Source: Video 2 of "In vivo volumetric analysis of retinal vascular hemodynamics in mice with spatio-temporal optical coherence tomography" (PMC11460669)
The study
The authors build a fast volumetric imaging system (STOC-T, a full-field form of optical coherence tomography using near-infrared light) for the eyes of living, isoflurane-anaesthetised mice, and use it to study blood flow in the retina and choroid.

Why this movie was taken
It examines how blood flow affects the STOC-T signal at different depths. The mouse is an albino BALB/c. There is no dye or label; brightness is the amplitude of backscattered light. Left: position of the slices in the volume. Bottom: face-on views of the nerve fibre layer (blue edge) and choroidal layer (brown-red edge). Top right: a depth cross-section (B-scan) cutting through a superficial vessel, with small maps of two measured regions. Top centre: mean amplitude over time in these regions, smoothed over five volumes: blue, the superficial vessel's branching; brown-red, the same lateral position deep in the choroid, where no major vessel is visible (labelled vessel "shadow"). About 113 volumes per second (8.9 ms apart), 340 volumes, about 3 s. Scale bars are probably 100 µm (not stated for this movie).

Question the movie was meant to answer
How does the signal vary over time at a superficial vessel, and at other depths at the same lateral position?

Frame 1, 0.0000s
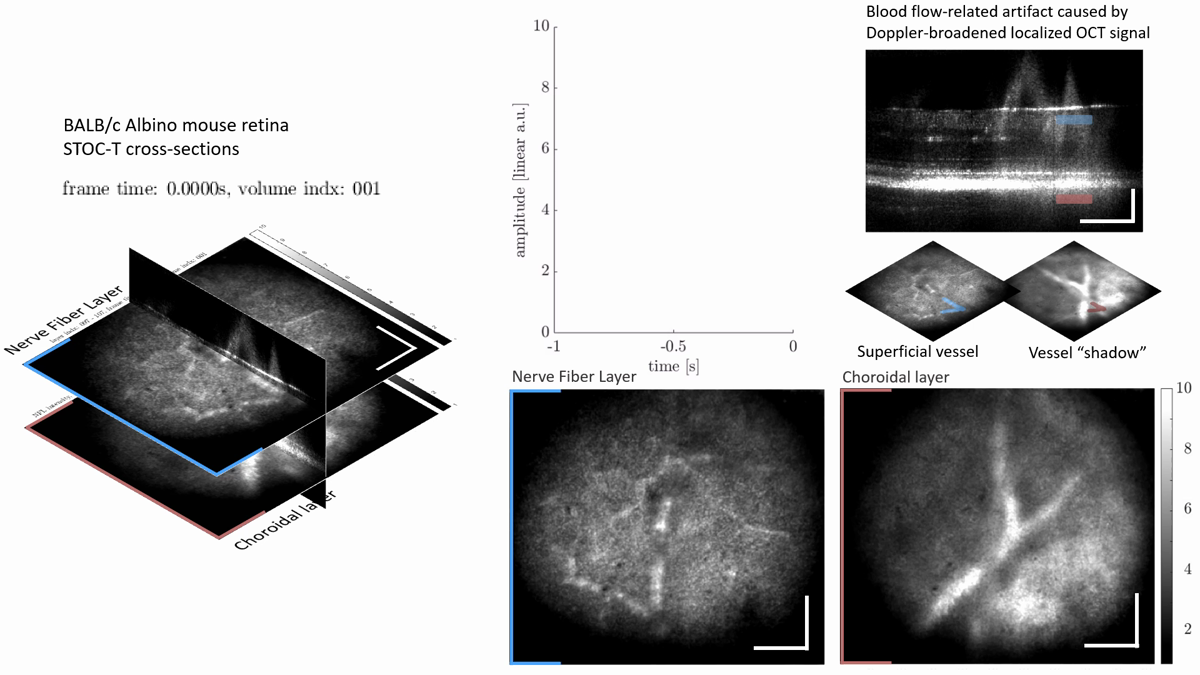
The mouse retina is fed from two sides. Superficial arteries and veins run in the nerve fibre layer and supply capillaries that nourish the inner retina, while the choroid, behind the pigment epithelium, feeds the photoreceptors. BALB/c mice lack melanin, so near-infrared light reaches the choroid and returns with little absorption. Here the nerve fibre layer carries thin, patchy vessels, whereas the choroid holds a broad, bright Y-shaped trunk whose layout does not match them, so it is probably a choroidal vessel.

Each heartbeat should drive a pulse of faster flow through both beds. Under isoflurane mouse hearts typically beat several times per second, so 113 volumes per second can sample each beat many times. Red cells scatter light strongly, and their motion Doppler-shifts it, which this method partly misreads as depth. That explains the peaked plumes rising from the inner retina into the vitreous, where no tissue lies.

The experiment asks whether the pulse at a superficial branch also modulates signal beneath it, in choroid without a major vessel. That could reflect blood overhead altering or misplacing light, or local choroidal flow. The traces are still empty, so this instant shows perfused anatomy but not the cardiac phase.

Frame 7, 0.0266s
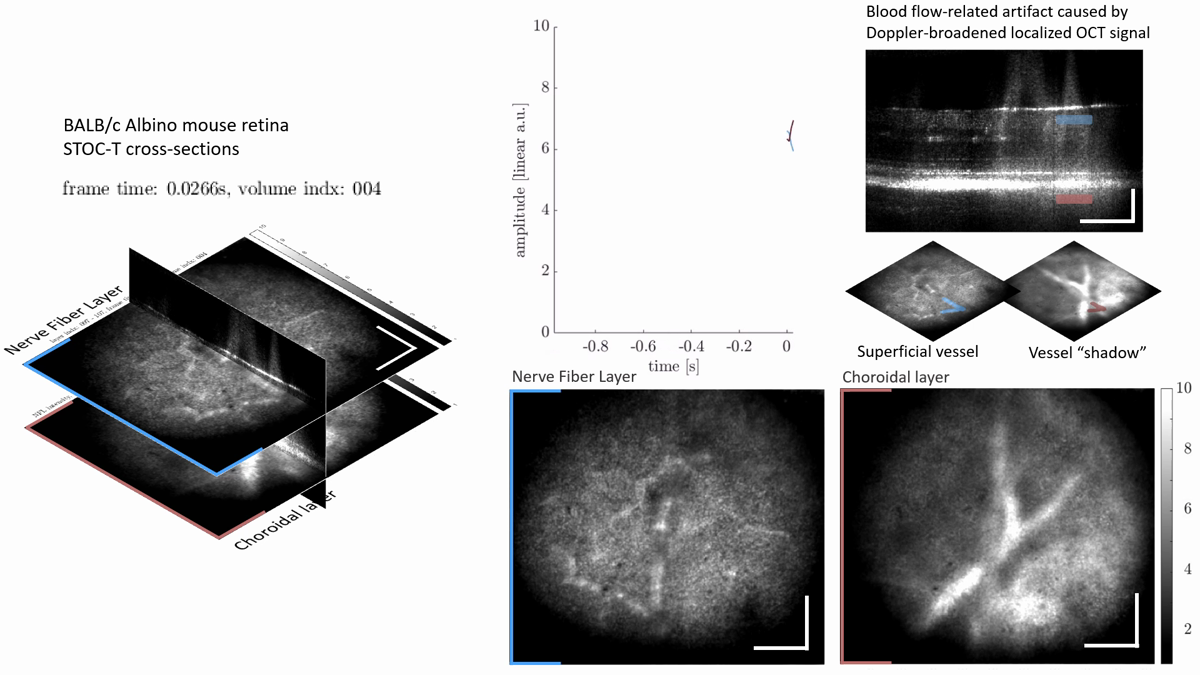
Blood in the superficial vessels is probably accelerating, as expected at the start of a cardiac pulse. Over 27 ms the plumes above the inner retina stretch to the top of the cross-section while growing fainter. Faster red cells impose a wider spread of Doppler shifts, so the same backscattered light is smeared over a greater apparent depth.

The vessels therefore lose signal at their true depth: bright segments in the nerve fibre layer dim, and the superficial trace falls from about 6.4 to 6. The trace from the choroid below rises to nearly 7. A faint streak also appears in the choroid beside the trunk, roughly under a superficial vessel, which favours retinal light misplaced downward over simple shadowing by blood, which should darken the choroid. Real choroidal filling could still contribute.

Only four volumes underlie these smoothed traces, so the pulse remains an inference until the change reverses and repeats.

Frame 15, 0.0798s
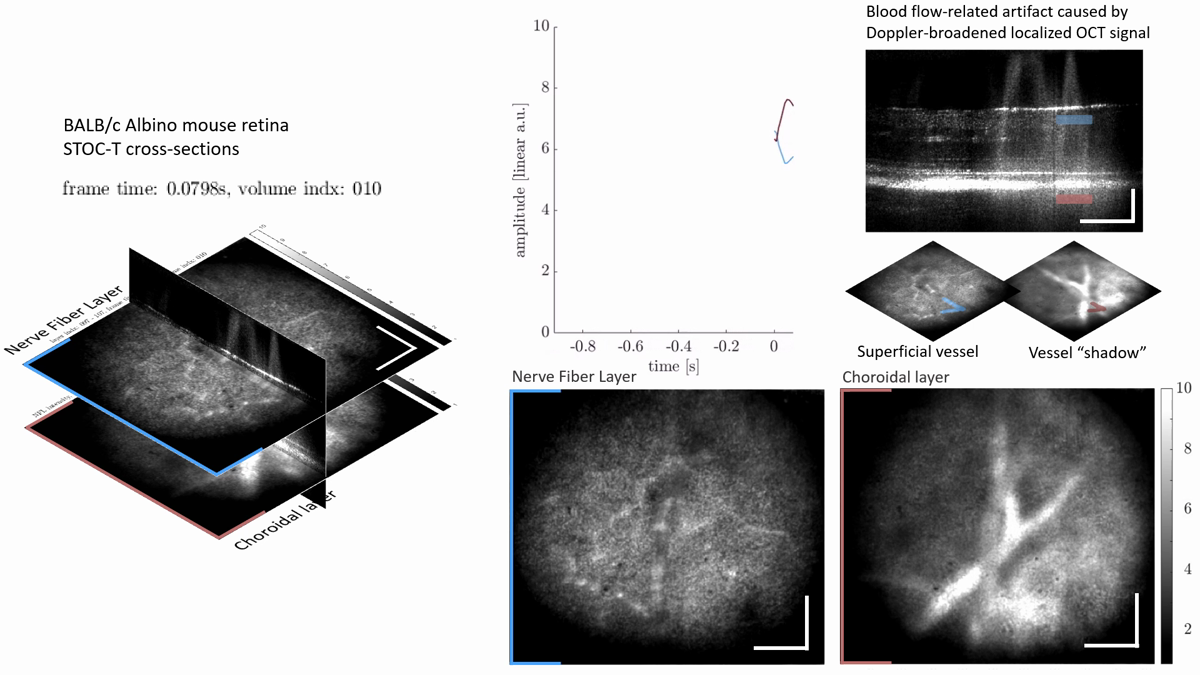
The first flow surge has probably peaked, and the blood in the superficial vessels is starting to slow. The superficial trace bottoms near 5.5 at roughly 0.06 s and recovers to about 5.7; the choroidal trace turns at nearly the same time, from about 7.6 to 7.4. This reversal supports a cardiac pulse, although one turn does not yet establish a rhythm. The five-volume smoothing, about 44 ms, would hide a short delay between the beds.

In the choroidal view, the streak beside the trunk has strengthened and a vertical haze has appeared along it. Both lie beneath superficial vessels that have faded in the nerve fibre layer. A choroid filling from its own supply would have little reason to copy the retinal pattern, so this favours Doppler-misplaced retinal light. One arm of the Y has also brightened, by about a fifth since the start, with no fading vessel above it, so some real choroidal pulsation may be mixed in. The plumes still reach high into the vitreous, so red cells are probably still moving fast.

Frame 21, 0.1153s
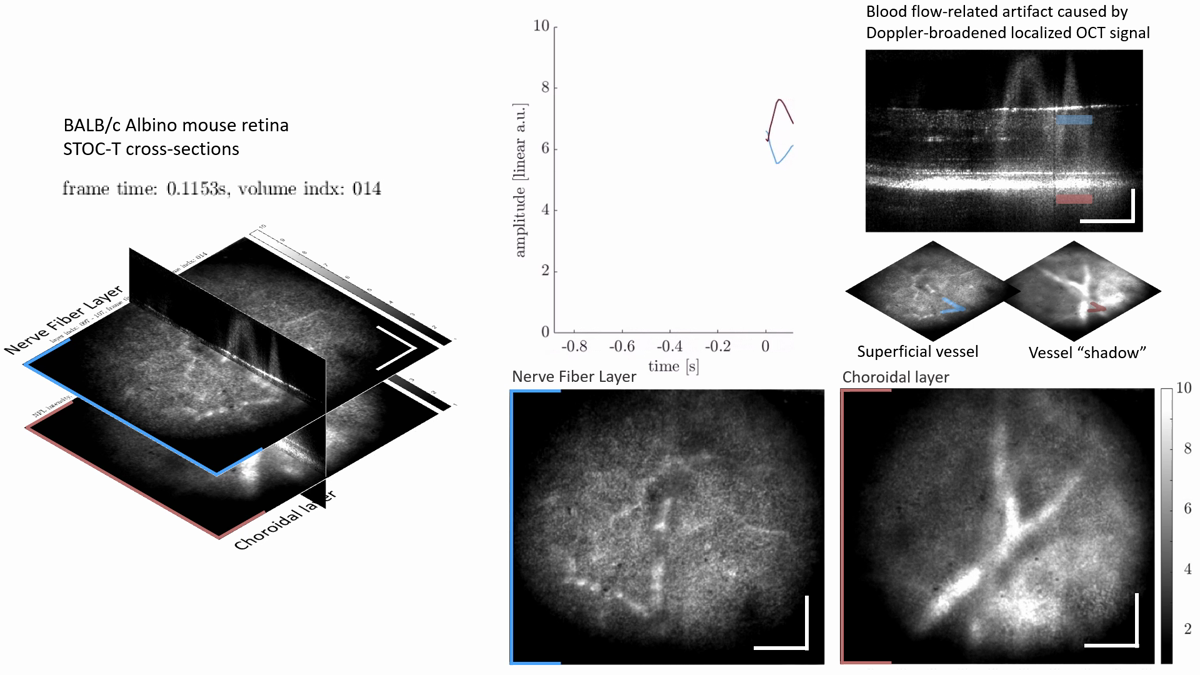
Blood in the superficial vessels is slowing down after the surge, probably as the heart moves into diastole. With less Doppler spreading, more of the red cells' backscattered light returns to its true depth: beaded vessel segments reappear in the nerve fibre layer, the superficial trace climbs from about 5.7 to 6.1, and the choroidal trace falls from about 7.4 to 6.9. The surge took roughly 0.06 s, but a similar time later neither trace is back at its start, fitting a quick systolic rise and slower run-off.

The plumes above the retina sharpen into rounded arches, probably because cells in mid-vessel move fastest and are displaced most, while those near the wall lag.

In the choroid, the side streak and haze fade as the retinal vessels above them brighten, a reciprocal exchange that strengthens the case for misplaced retinal light. The trunk persists, but the arm that brightened on its own is dimming too, so a smaller choroidal pulse is not excluded. A second beat is still needed to establish rhythm.

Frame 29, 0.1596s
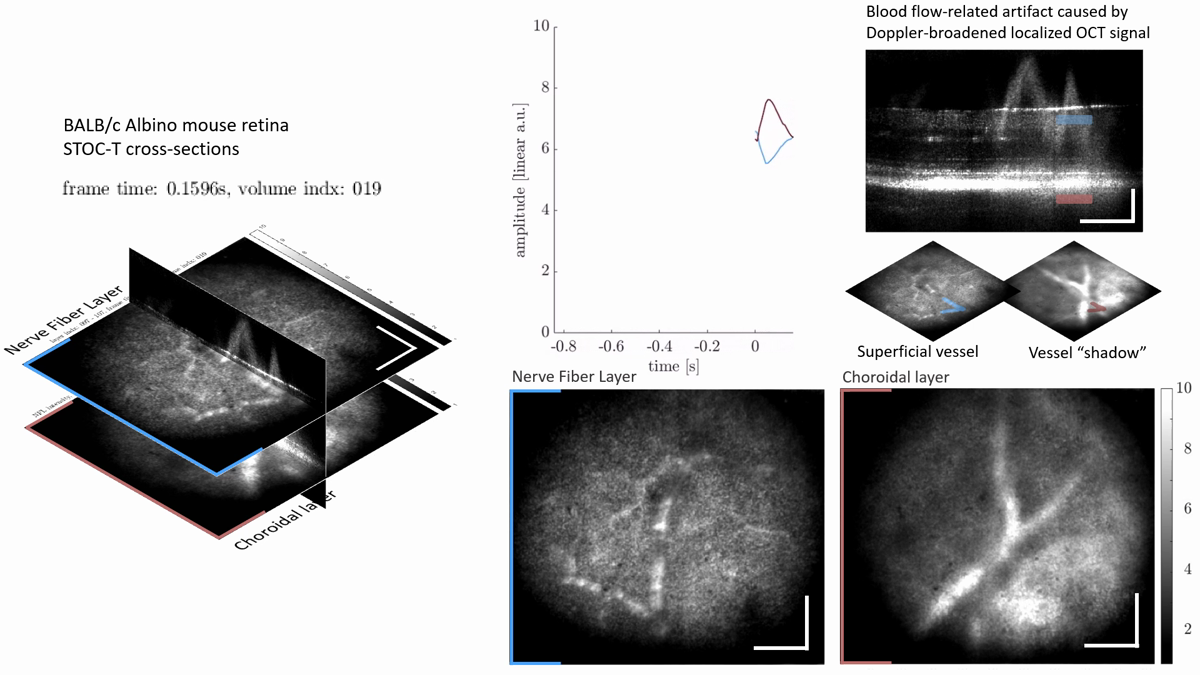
Blood in the superficial vessels has slowed to about its pre-surge speed, so this is probably late diastole. The superficial trace has climbed from about 6.1 to 6.4 and the choroidal trace has fallen from about 6.9 to 6.4, close to where both began. The run-off has taken roughly 0.1 s, against about 0.06 s for the surge. Slower recovery would be expected if stretched arteries recoil and keep pushing blood onward after ejection ends.

Flow has not stopped. The plumes still stand above the retina, but they are more compact, and the narrower one is clearly shorter, so the red cells' Doppler shifts now cover a smaller range. Nerve fibre layer vessels look brighter and more continuous, while the faint streak beside the choroidal trunk has nearly gone.

The trunk's core stays bright, but it sits near the top of the display range and could hide a modest pulse. The Y's arm away from the superficial vessels has returned to its starting brightness, after rising by about a fifth, so this choroidal vessel may carry its own pulse.

The traces meeting is not equal flow, because each region has its own baseline brightness. A second surge has yet to appear.

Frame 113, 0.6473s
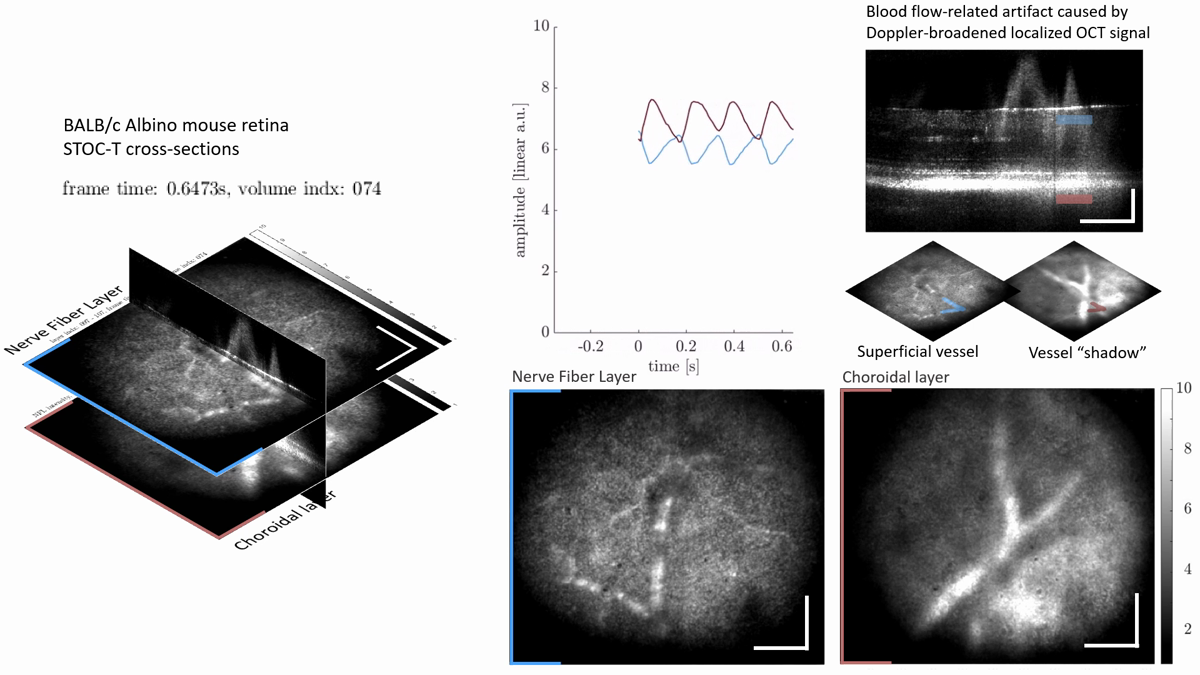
The superficial retinal vessels are being driven by a regular heartbeat, which settles the rhythm earlier notes were waiting for. The traces now hold four surges, peaking in the choroidal region at about 0.06, 0.23, 0.39 and 0.56 s. That is roughly 6 beats per second (about 360 per minute), plausible for a mouse heart under isoflurane and faster than such mice usually breathe.

Each beat keeps the asymmetry of the first: a surge of about 0.06 s, then a run-off of about 0.1 s. The superficial signal falls to about 5.5 each time as the choroidal signal rises to about 7.5. During the latest surge the side streak and haze reappeared in the choroid, then faded. This repeated mirror-image exchange strengthens the case for Doppler-misplaced retinal light, though real choroidal pulsation remains possible.

The choroidal low points vary slightly, from about 6.3 to 6.6, perhaps because diastolic flow differs between beats. Blood is now slowing again, with compact plumes and restored nerve fibre layer vessels.

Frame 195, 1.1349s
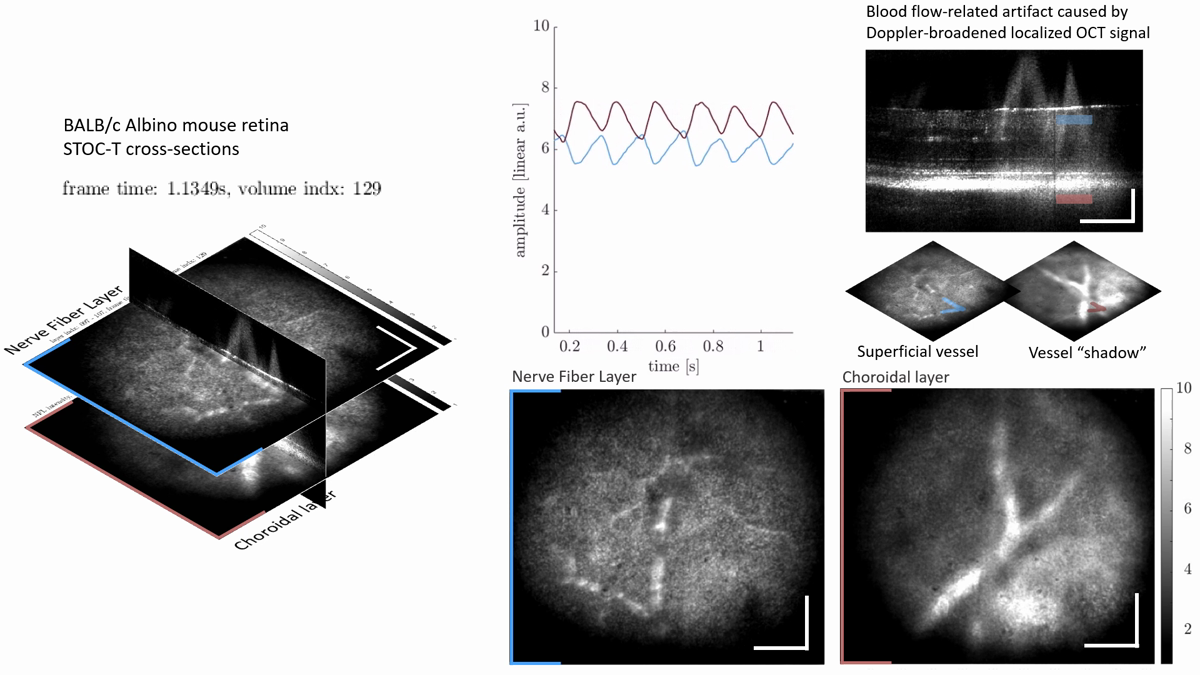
The heart keeps driving blood through the superficial vessels at about 6 beats per second, with slightly uneven timing. Three more surges peak in the choroidal trace near 0.75, 0.89 and 1.05 s; timed by the steep upstroke, which is sharper than the rounded peaks, the gaps are about 0.18, 0.15 and 0.16 s. In the longest gap the choroidal haze beneath the central vessel falls lowest and the superficial trace rises past the choroidal one; in the short gap the traces stay apart. A longer pause probably lets red cells slow further before the next ejection.

The whole retina and choroid also jerk together by a very small distance near 0.77 s, as they did near 0.28 s. These twitches are about 0.5 s apart, too slow for the heart, so breathing is a likely source. Both coincide with a shallow choroidal low, although the movement itself could slightly alter the signal.

Peak choroidal signal stays near 7.5, so there is no sign of failing perfusion. In the latest beat, superficial vessels faded as the choroidal streak appeared, then recovered as it vanished. The repeat again favours misplaced retinal light, though a smaller choroidal pulse is still possible.

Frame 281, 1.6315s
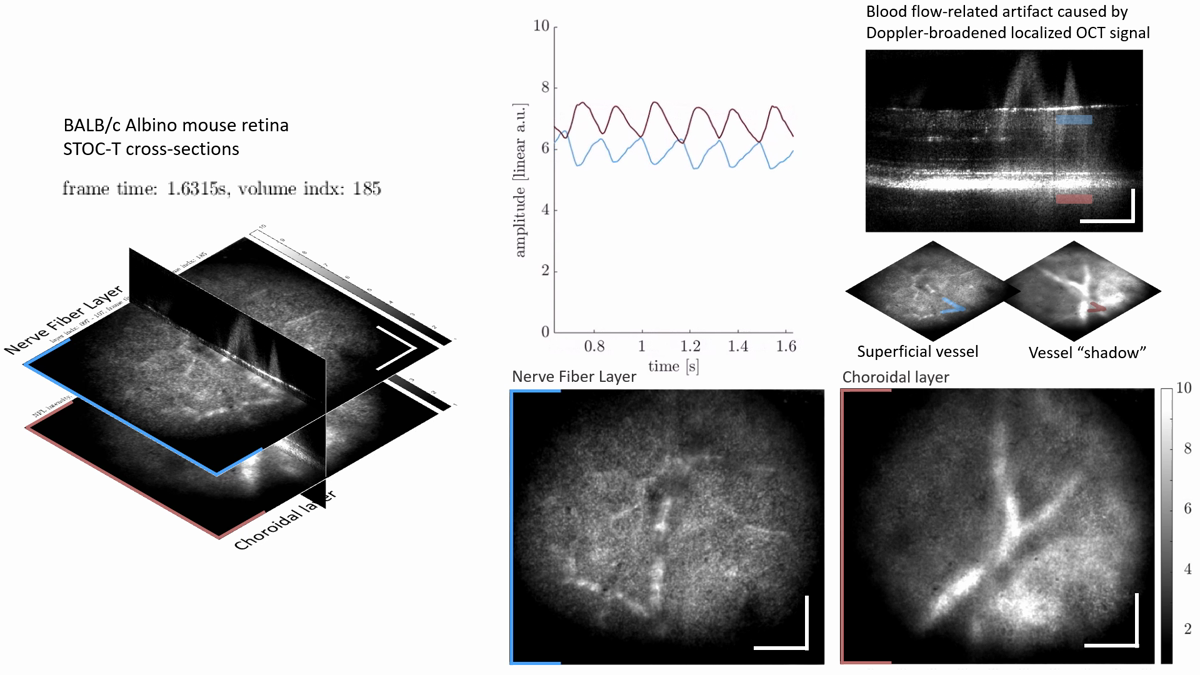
The heart is still pulsing the superficial vessels at about 6 beats per second, with three more surges peaking in the choroidal trace near 1.23, 1.38 and 1.55 s. Their gaps, about 0.18, 0.15 and 0.16 s, repeat the previous long-short-medium order. The tissue twitches again near 1.28 s, the third time at about 0.5 s spacing, close to the period of that order. Breathing acting on heart rate is therefore a reasonable guess.

Each surge still exchanges signal between depths: in the latest beat the streak and haze beside the choroidal trunk appeared as retinal vessels faded, then receded as they recovered.

Beneath this exchange, the superficial trace drifts down, its diastolic highs slipping from about 6.3 to 6.1 and its systolic lows from about 5.5 to 5.4. Tissue in the middle of the field keeps its brightness, while the edge of the imaged field beside the measured branching dims in both layers, by roughly a tenth on average so far. A small shift of the eye or of the light entering the pupil would do this; a change in perfusion would not darken one edge of both beds.

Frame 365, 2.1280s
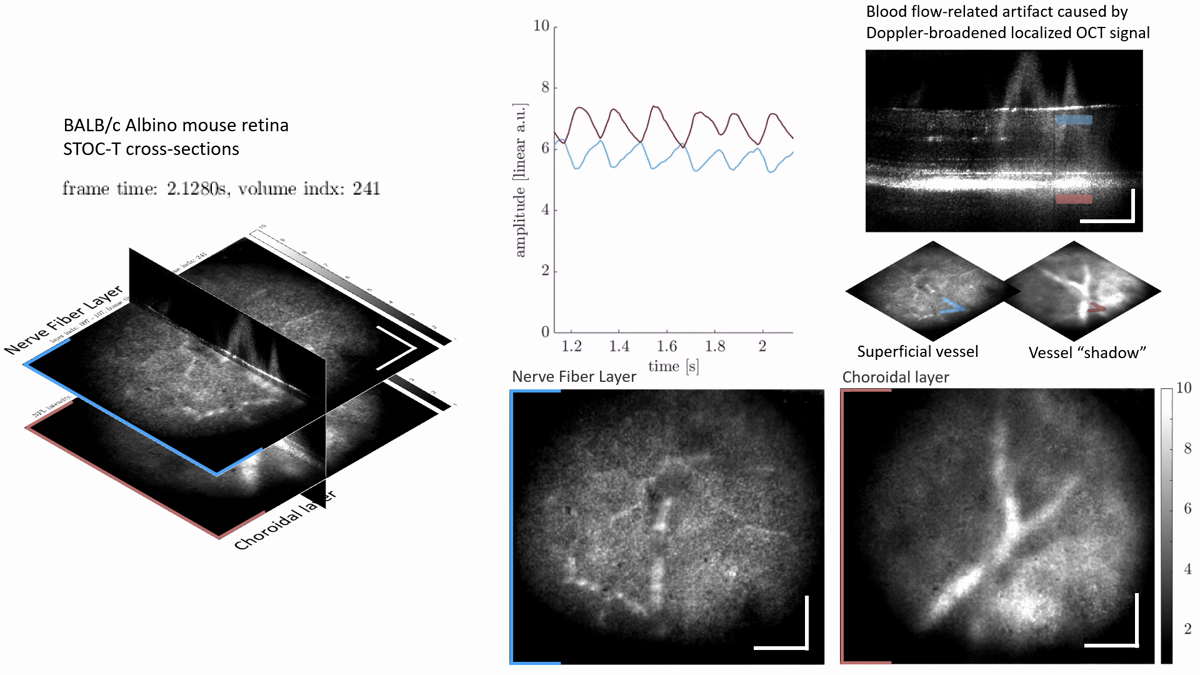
The heart keeps pulsing the superficial vessels at about 6 beats per second. Three more surges peak in the choroidal trace near 1.74, 1.88 and 2.04 s, with gaps of about 0.18, 0.15 and 0.16 s, a third long-short-medium round. The group repeats about every 0.5 s, and a fourth tissue twitch, near 1.80 s, keeps almost the same spacing. That is nearly two per second, or about 117 per minute, within the range reported for isoflurane-anaesthetised wild-type mice (PMC11004241). Each twitch now comes slightly later after its beat, so it is not simply driven by the heart. Breathing is the likeliest source and can alter both heart rate and cardiac filling, although no breathing trace was recorded.

The choroidal signal again falls lowest, to about 6.0 to 6.1, in the longest gap, supporting further slowing of red cells during a longer pause.

In the latest beat, the streak and haze strengthened as retinal vessels faded, then receded as those vessels returned. The choroidal peaks have slipped to about 7.2 and the superficial lows to about 5.3. The loss is still confined to the field's edge beside the branching, with central tissue unchanged, so a shifting eye or light path explains it better than lens focus, corneal clouding or changing perfusion.

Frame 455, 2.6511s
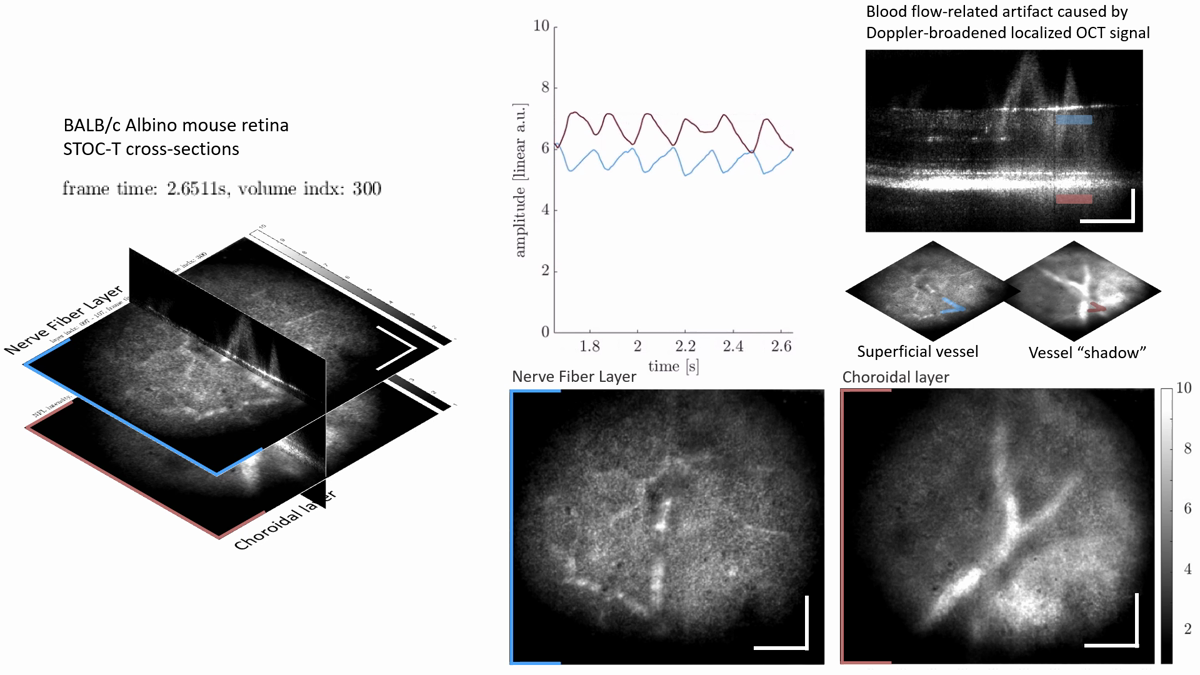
The heart keeps the superficial vessels pulsing at about 6 beats per second. The choroidal trace shows three more surges near 2.20, 2.36 and 2.54 s, and the gaps, about 0.17, 0.16 and 0.17 s, are more even than the earlier long-short-medium rounds. The fifth tissue twitch still arrives on schedule near 2.31 s, about 0.5 s after the last, but later within its beat than before. Steady breathing slipping against the heartbeat would change which gap is lengthened, so the altered order fits breathing that goes on unchanged.

During that twitch the choroidal trace stalls near 6.6 instead of completing its fall, and the next surge starts from there. This is the shortest of the three gaps, so red cells probably had less time to slow, and tissue movement may add to the plateau. In the longer gap that follows, the signal drops to about 5.9, its lowest so far, and meets the superficial signal, as expected if red cells slow further before the next ejection.

In the latest beat, the streak and haze beside the choroidal trunk again appeared as retinal vessels faded, then receded. Choroidal peaks are now near 7.0 to 7.1 and superficial lows near 5.2, as the field's edge beside the branching goes on dimming.

